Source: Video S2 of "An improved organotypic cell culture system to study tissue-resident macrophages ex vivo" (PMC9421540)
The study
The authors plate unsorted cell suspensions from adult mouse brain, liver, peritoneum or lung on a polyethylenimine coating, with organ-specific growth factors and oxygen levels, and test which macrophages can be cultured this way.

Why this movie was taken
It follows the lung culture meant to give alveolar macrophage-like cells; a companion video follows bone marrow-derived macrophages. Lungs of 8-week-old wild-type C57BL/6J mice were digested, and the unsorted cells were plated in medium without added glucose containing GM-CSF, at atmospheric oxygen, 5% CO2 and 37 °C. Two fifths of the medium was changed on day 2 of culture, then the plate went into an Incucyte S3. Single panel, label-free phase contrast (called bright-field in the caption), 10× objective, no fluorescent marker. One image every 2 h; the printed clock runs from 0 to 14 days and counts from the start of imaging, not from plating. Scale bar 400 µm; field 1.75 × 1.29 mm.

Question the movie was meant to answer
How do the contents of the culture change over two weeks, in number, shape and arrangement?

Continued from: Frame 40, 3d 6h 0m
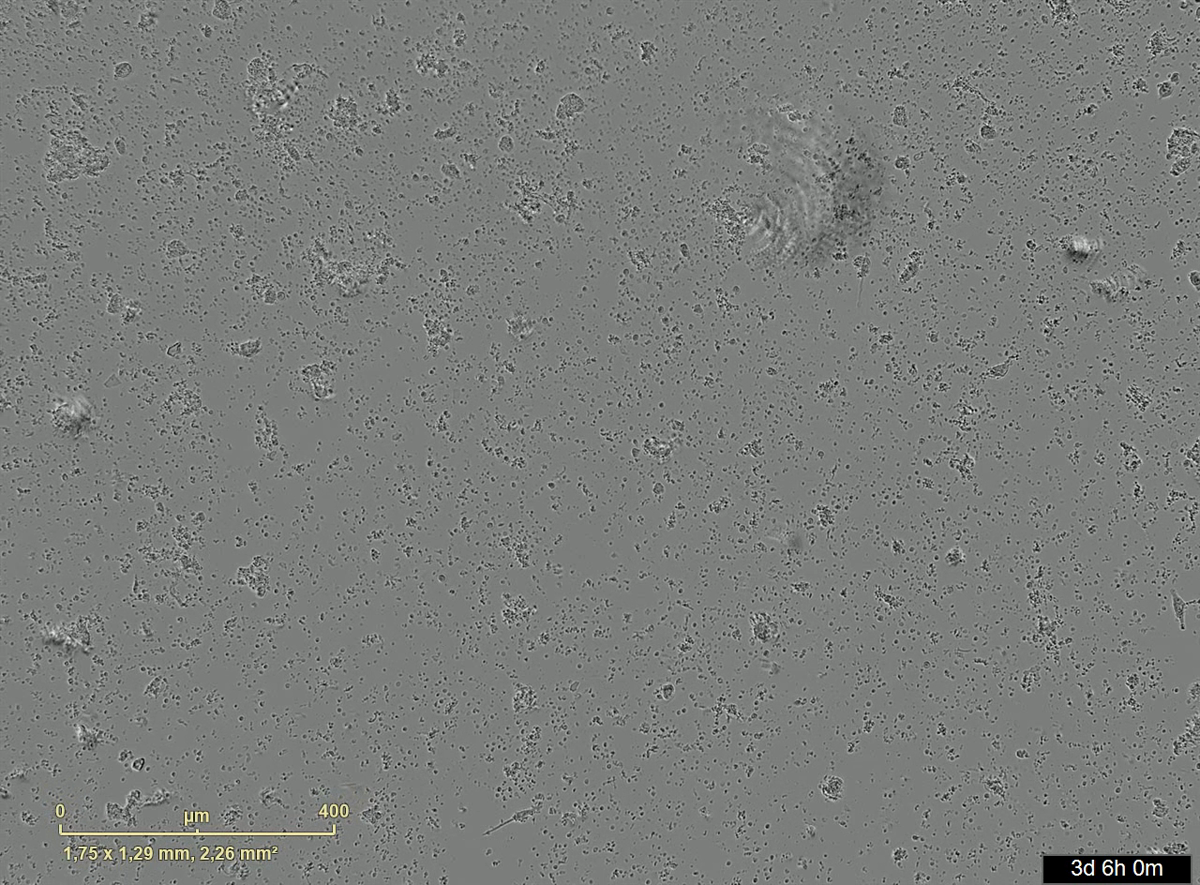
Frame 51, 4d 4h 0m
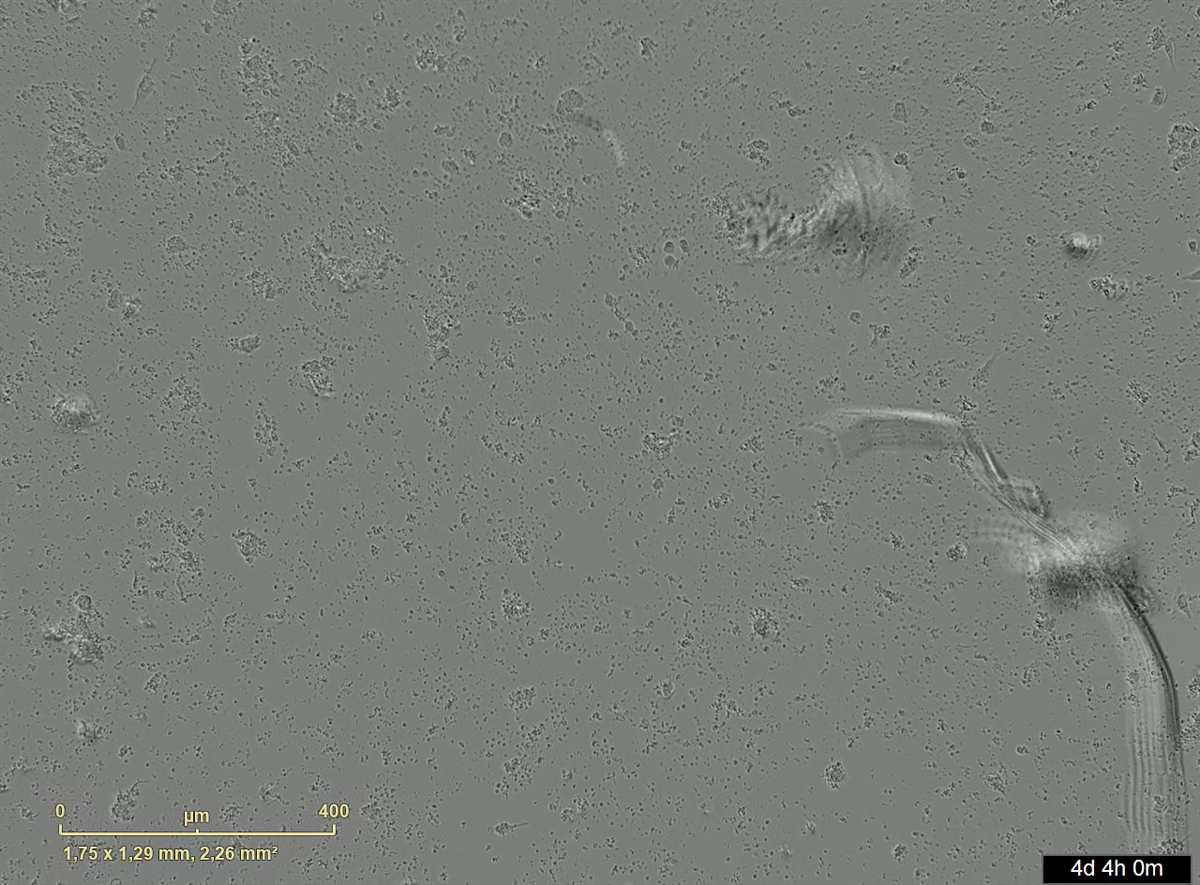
The sparse living cells keep remodelling, and one has probably divided, about six days after plating. In mid-culture a lone rounded cell, about 15–20 µm across, wanders and enlarges slightly through 3d 16h; at 3d 18h two smaller round bodies touch at its place, and by 4d 0h they separate as two cells that stay side by side to 4d 4h. No second mobile cell was beside it just before, so division explains the pair better than a chance meeting. A dark oval body beside them never moves and is probably debris. Their size and round form would suit macrophages.

Elsewhere a branched cell in the outer half draws in to a compact body with a short thread by 3d 10h, is compact at 4d 0h, then extends a pointed process by 4d 4h. A compact cell near a settled aggregate on the far side lengthens into a spindle with thin ends. The migrating cell near the lower edge is short again. These cycles fit fibroblast-like cells or macrophages.

The striated, folded ribbon arrives between 4d 2h and 4d 4h. Cells could not build it so fast; it is probably a drifting fibre or tissue strip. The edge spindle is still visible beside it. The small bodies look fainter, but contrast has changed too, so I would not infer clearance.

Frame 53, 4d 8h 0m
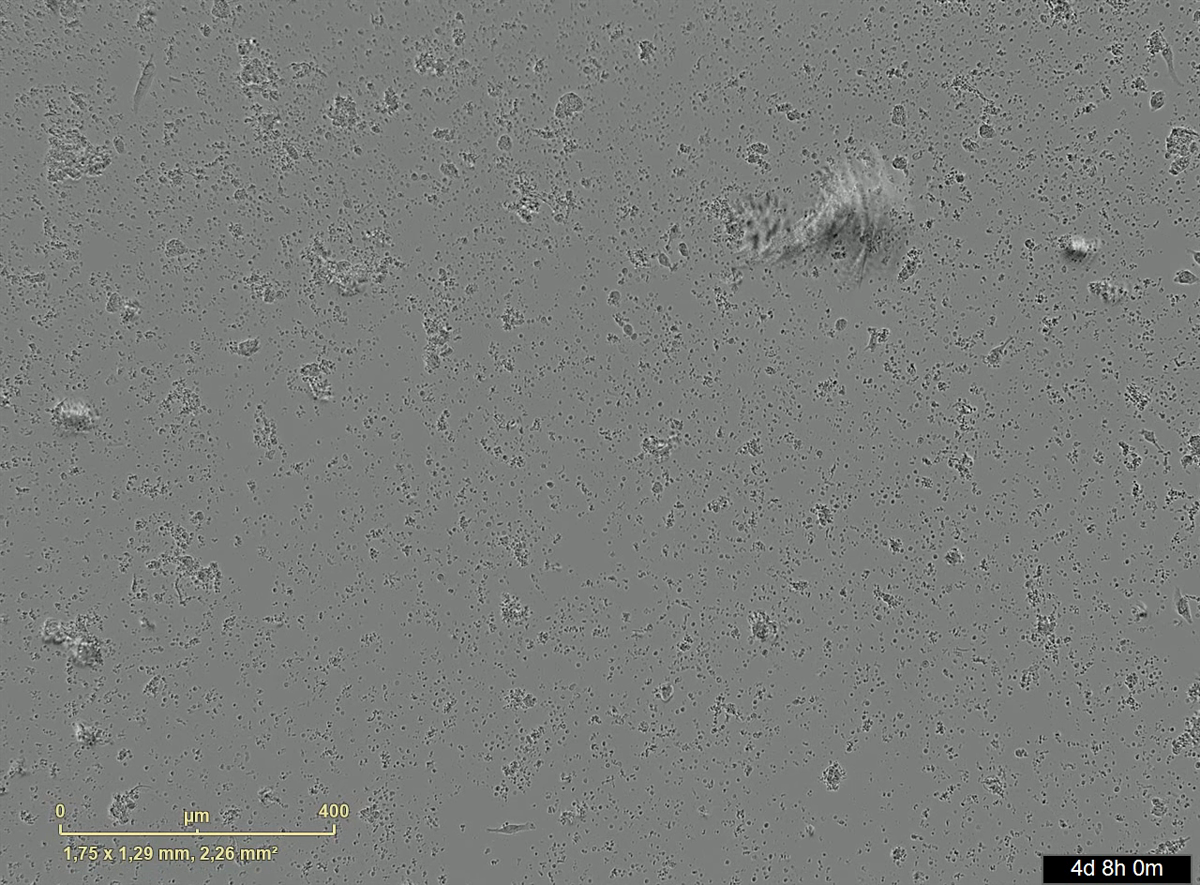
The attached cells keep reshaping as the loose ribbon leaves. It is gone by 4d 6h, and the deposited layer beneath shows no bare track, so it had probably only rested there and then drifted off with moving medium. The edge spindle came through in place: it sits at the same spot before, beside and after the ribbon, and is now a flat, angular cell. Farther along that edge, a separate cell with a forked thread has moved into view.

Elsewhere the spindle on the far side broadens and lengthens to about 90 µm, and the cell near the lower edge stretches out again to about 65 µm. The pointed cell in the outer half draws in and shifts slightly. In mid-culture, the two probable daughters become more oval and crawl apart, which shows that they are living, motile cells, possibly macrophages.

The small bodies look crisp again by 4d 8h and still cover the surface, so their earlier fading was optical rather than clearance. A probable division has occurred, but no wider expansion is evident.

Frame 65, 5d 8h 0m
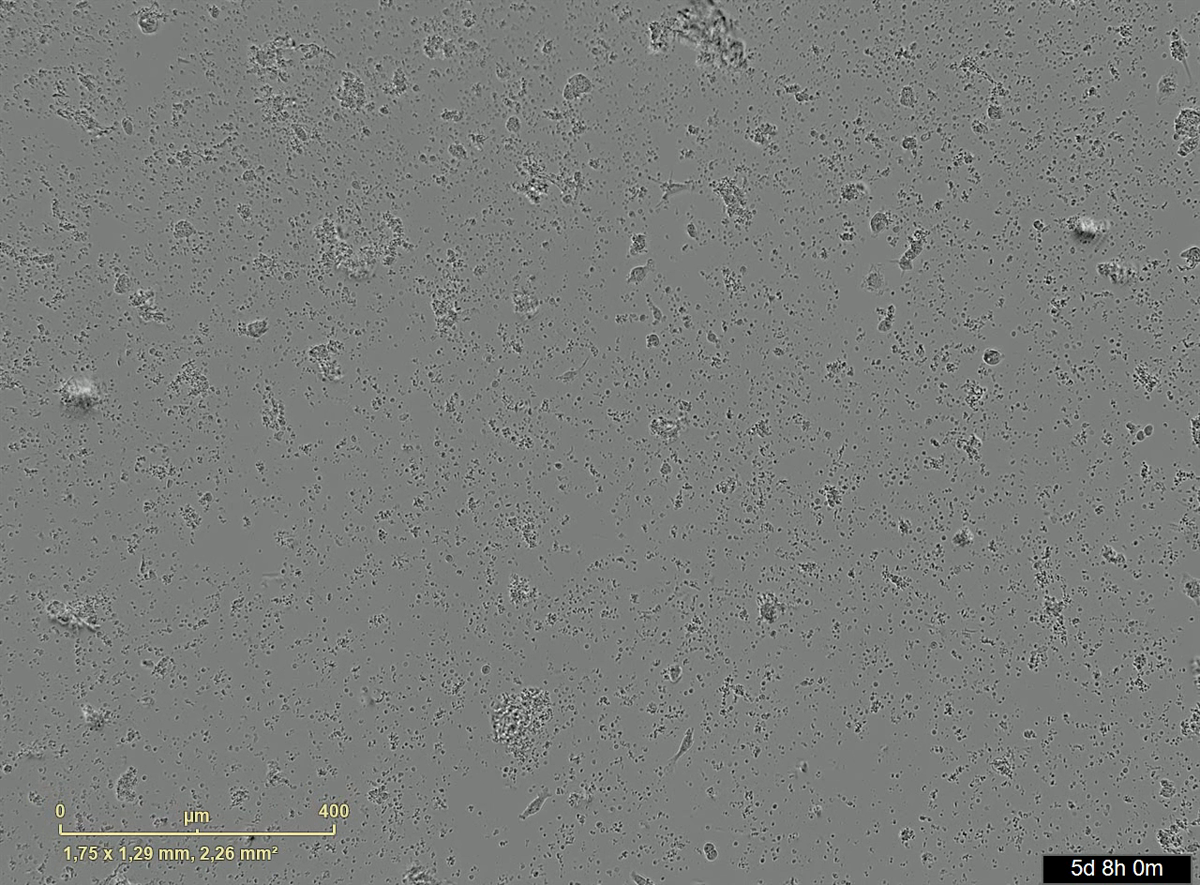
The sparse adherent population is growing slowly and beginning to clear its own surroundings. Near the outer edge one cell, a single spindle at 5d 6h, is replaced at 5d 8h by two touching round bodies of similar size beside a fixed debris clump, the form expected just after cell division. More spindle or branched cells now stand clear of the deposit, including two above the lower edge and several in mid-culture. Other cells stay compact: one with a process at 4d 8h draws it in by 4d 10h and remains a rounded disc, about 25–28 µm across, through 5d 8h. A neighbour elongates at 4d 10h, then also becomes a broad disc. Such long rounding is not mitotic; a macrophage-like form is possible, as is stress.

The raised tissue leaves after 4d 20h. By 5d 0h one piece lies at each of two other sites, probably after tearing or drifting; the lower one then settles flat.

Small bodies still cover most of the surface, but bare patches now surround some motile cells. Around the mid-culture group about two thirds of the bodies present at 3d 0h are still in place, against at least 95% where no cells have been. Uptake or gathering by the cells would explain this better than washing, though engulfment is not resolved.

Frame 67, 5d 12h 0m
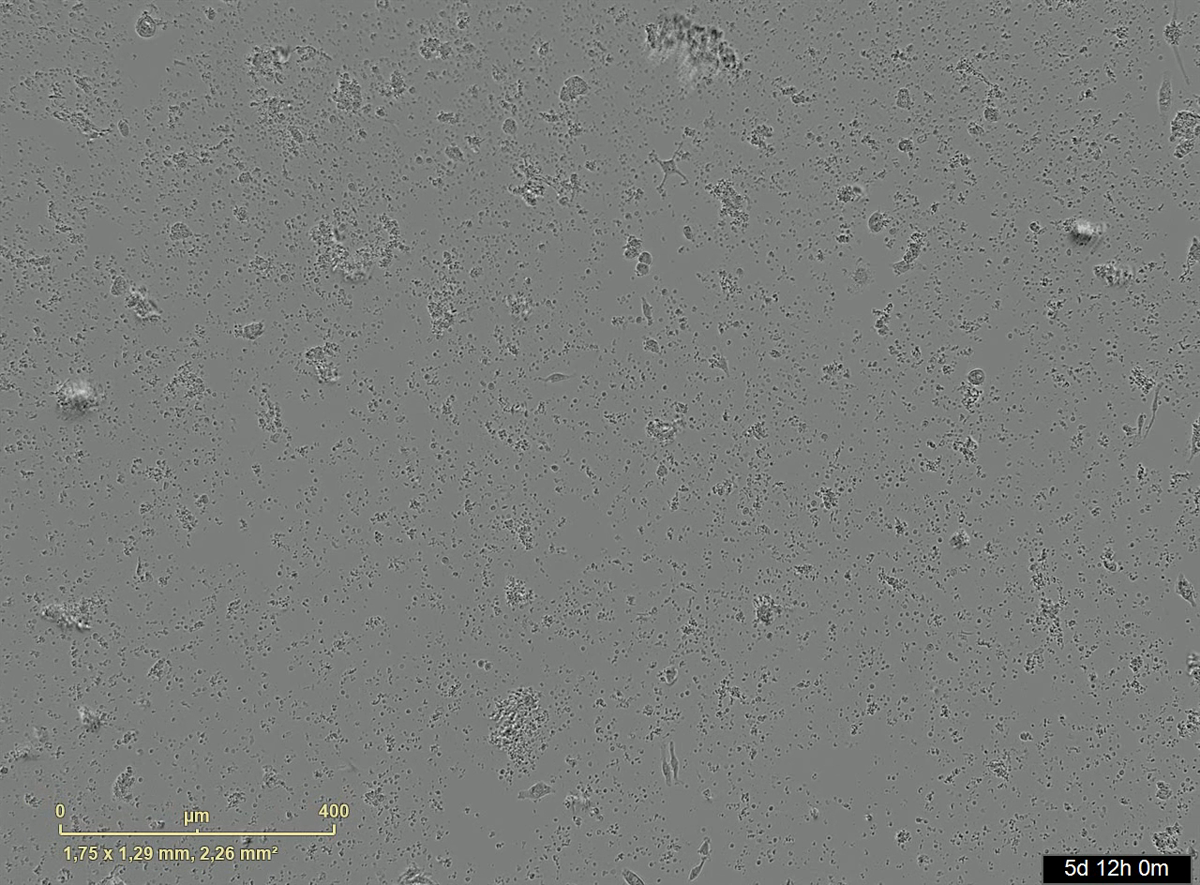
Several cells divide within hours of each other, about 7.5 days after plating. Above the lower edge the lone spindle, about 75 µm long at 5d 8h, rounds up and is two touching round bodies at 5d 10h; by 5d 12h two spindles lie side by side at its place. That order of spindle, round doublet and paired spindles is what mitosis followed by respreading of daughters gives, even though the split itself falls between images. The touching round bodies near the outer edge follow the same course: they elongate by 5d 10h, then form a long spindle beside a shorter cell. In mid-culture a third spread cell, still broad and pointed at 5d 10h, is two touching round bodies at 5d 12h, so it has probably divided as well.

A neighbouring mid-culture cell takes on a star shape. A disc-shaped cell moves roughly 30–35 µm to touch a debris cluster; macrophage-like behaviour is possible, but I see no engulfment. Apart from bare patches around motile cells, the small bodies still cover the surface, so expansion is only beginning.

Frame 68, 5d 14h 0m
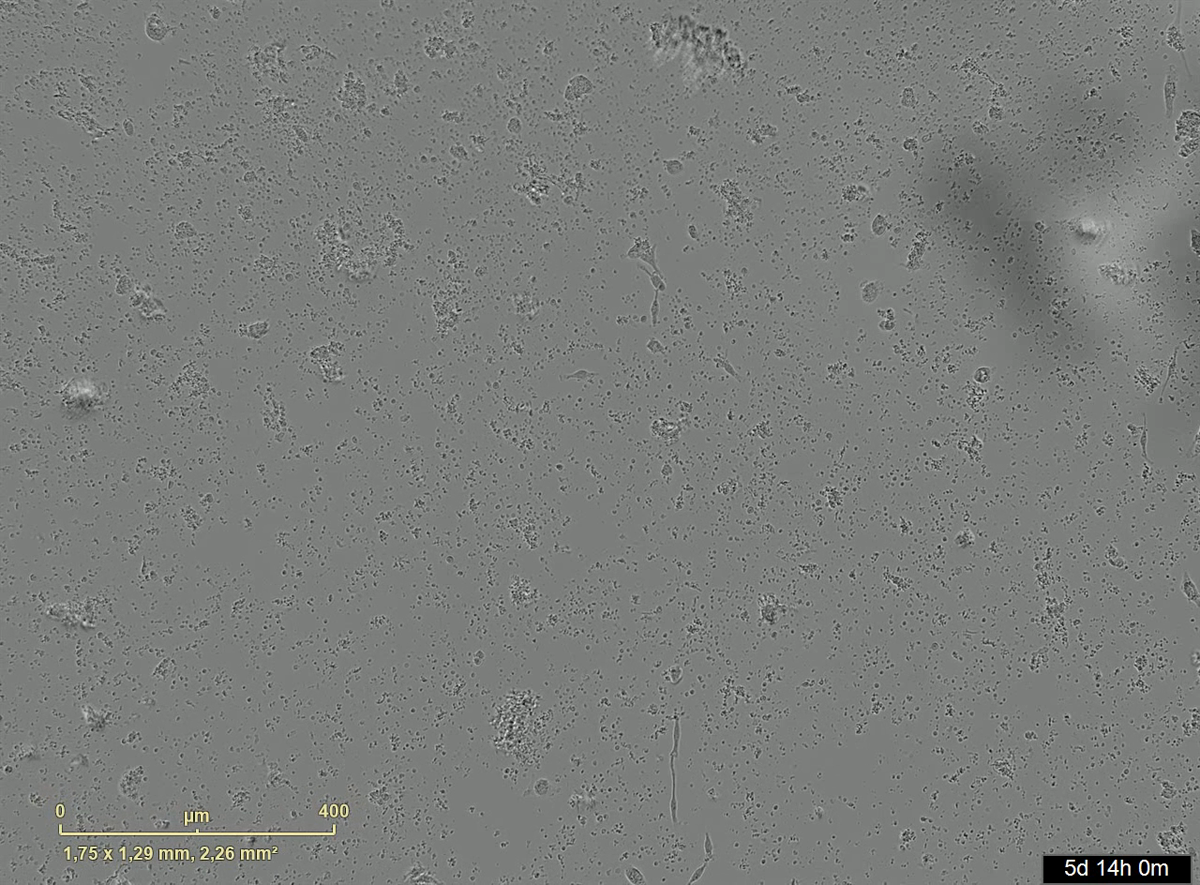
The daughter pairs now behave as separate motile cells, which strengthens the case for proliferation. Above the lower edge, the two side-by-side spindles have slid apart along their shared axis. They now lie end to end over about 150 µm, joined or touching by a thin thread, probably retraction fibres or overlapping processes. The pair near the outer edge also separates: the longer spindle shifts roughly 55 µm one way, while the shorter cell lengthens to about 70 µm on the other side. Both fit daughters respreading and crawling apart.

In mid-culture, the touching round pair has respread into slender cells, which now form a chain about 120 µm long with a broad, debris-laden neighbour. The star-shaped cell has withdrawn its arms, and a compact disc stands in its place; it has probably rounded up, perhaps to divide in turn.

The small bodies persist beneath a shadow probably cast by something floating above, so clearance remains confined to patches around the cells.

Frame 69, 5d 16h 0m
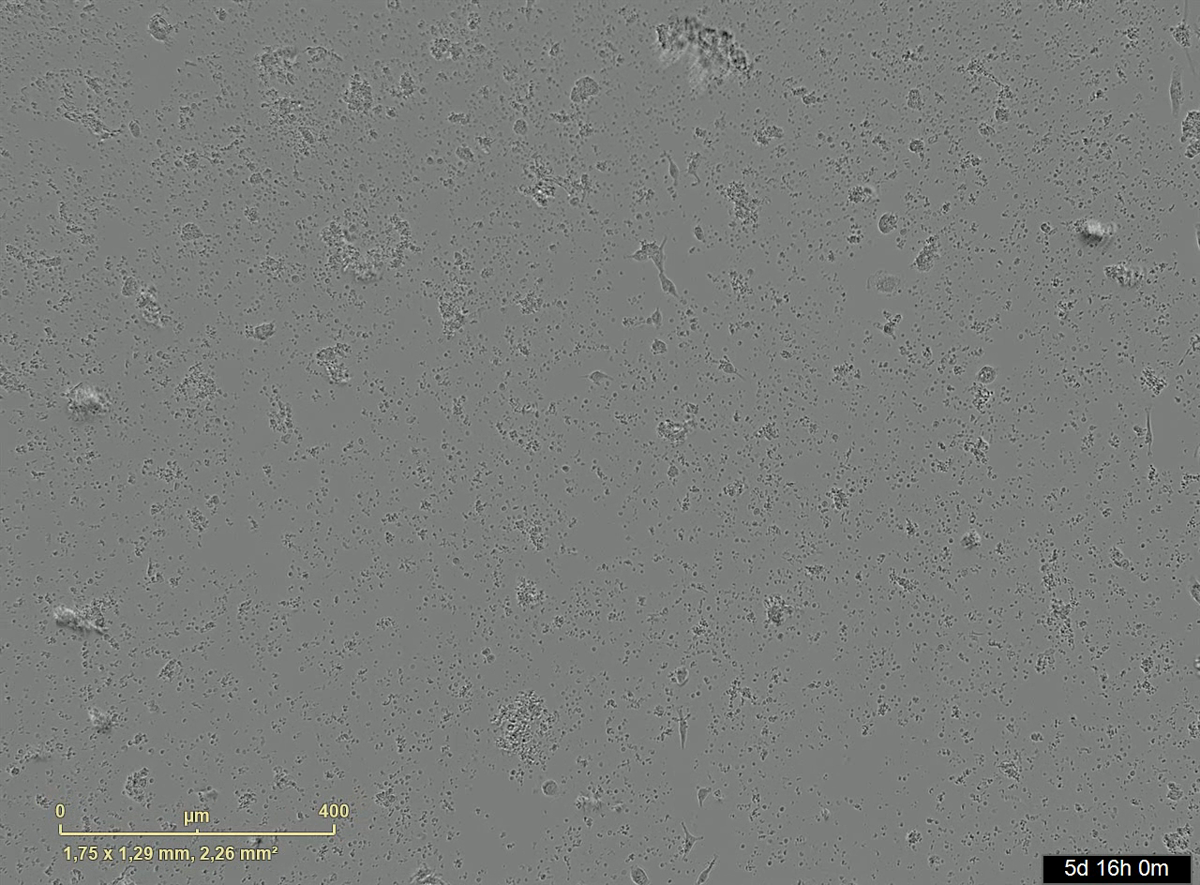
Another division has completed in mid-culture, and the earlier daughters keep crawling apart. The star-shaped cell that rounded into a disc at 5d 14h gives way to two small spindles about 30 µm apart at its site. Star, disc and paired spindles in successive images fit mitotic rounding and respreading of daughters, although the split falls between images. With the cells above the lower edge, near the outer edge and beside the debris-laden mid-culture cell, this makes four probable divisions in about ten hours. Above the lower edge, the end-to-end pair no longer shows its connecting thread: one cell remains a spindle, while its partner is short and angular, set to one side.

Other cells change type of spread. A granular disc in the outer half flattens into a thin, broad sheet about 45 µm across, probably by extending lamellipodia, while a mid-culture spindle becomes a compact oval. Such shape switching suits macrophages but does not identify them.

The shadow has gone, and the small bodies beneath it remain, so clearance is still local rather than bulk.

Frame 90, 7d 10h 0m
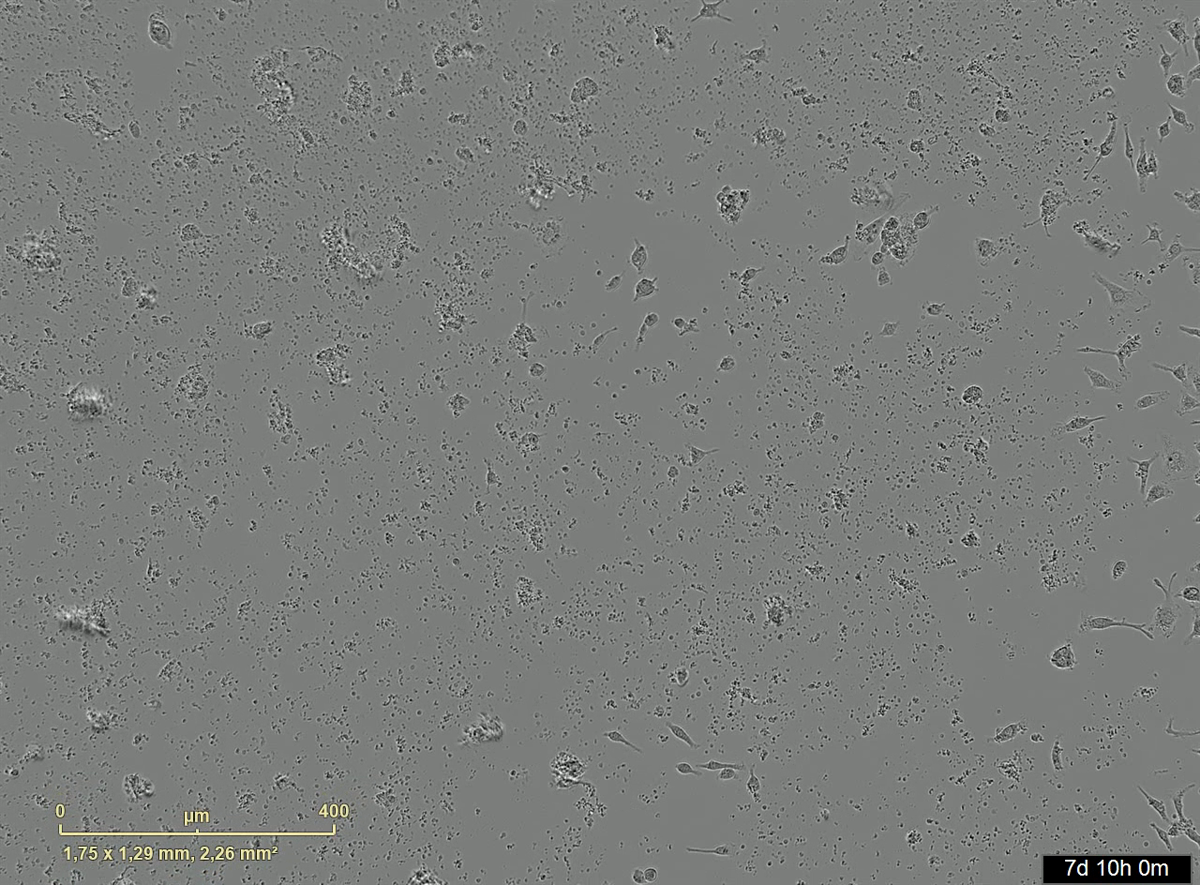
The adherent population now expands clearly, and the bare patches around its cells merge into wider cleared ground. Near the outer edge about ten spread cells are visible from 6d 4h to 6d 12h, about twenty by 7d 0h and more than thirty by 7d 10h, as tapered, branched and disc-shaped forms. Above the lower edge, one daughter of the 5d 10h division rounds up at 6d 12h and is a round doublet at 6d 14h, so that cell's cycle is about 28 h; its neighbours also form doublets at 6d 10h and 7d 2h. Tripling near the outer edge within a day is faster than that, so migration from beyond the field probably adds to division there.

Clearance tracks the cells. Around the mid-culture group only about 40% of the small bodies remain in place by 6d 4h and 30% by 7d 10h, while nearly all persist in cell-free patches between. That argues against bulk washing and favours cells engulfing or gathering debris; several are granular, though uptake itself is not resolved. With GM-CSF supplied, expanding alveolar macrophage-like cells become the likelier reading, with stromal cells possible among them.

A granular mass that appears by 6d 0h rounds up by 6d 12h, and by 7d 4h gives way to a cluster of distinct cells. They may have been consuming it or emerging from it.

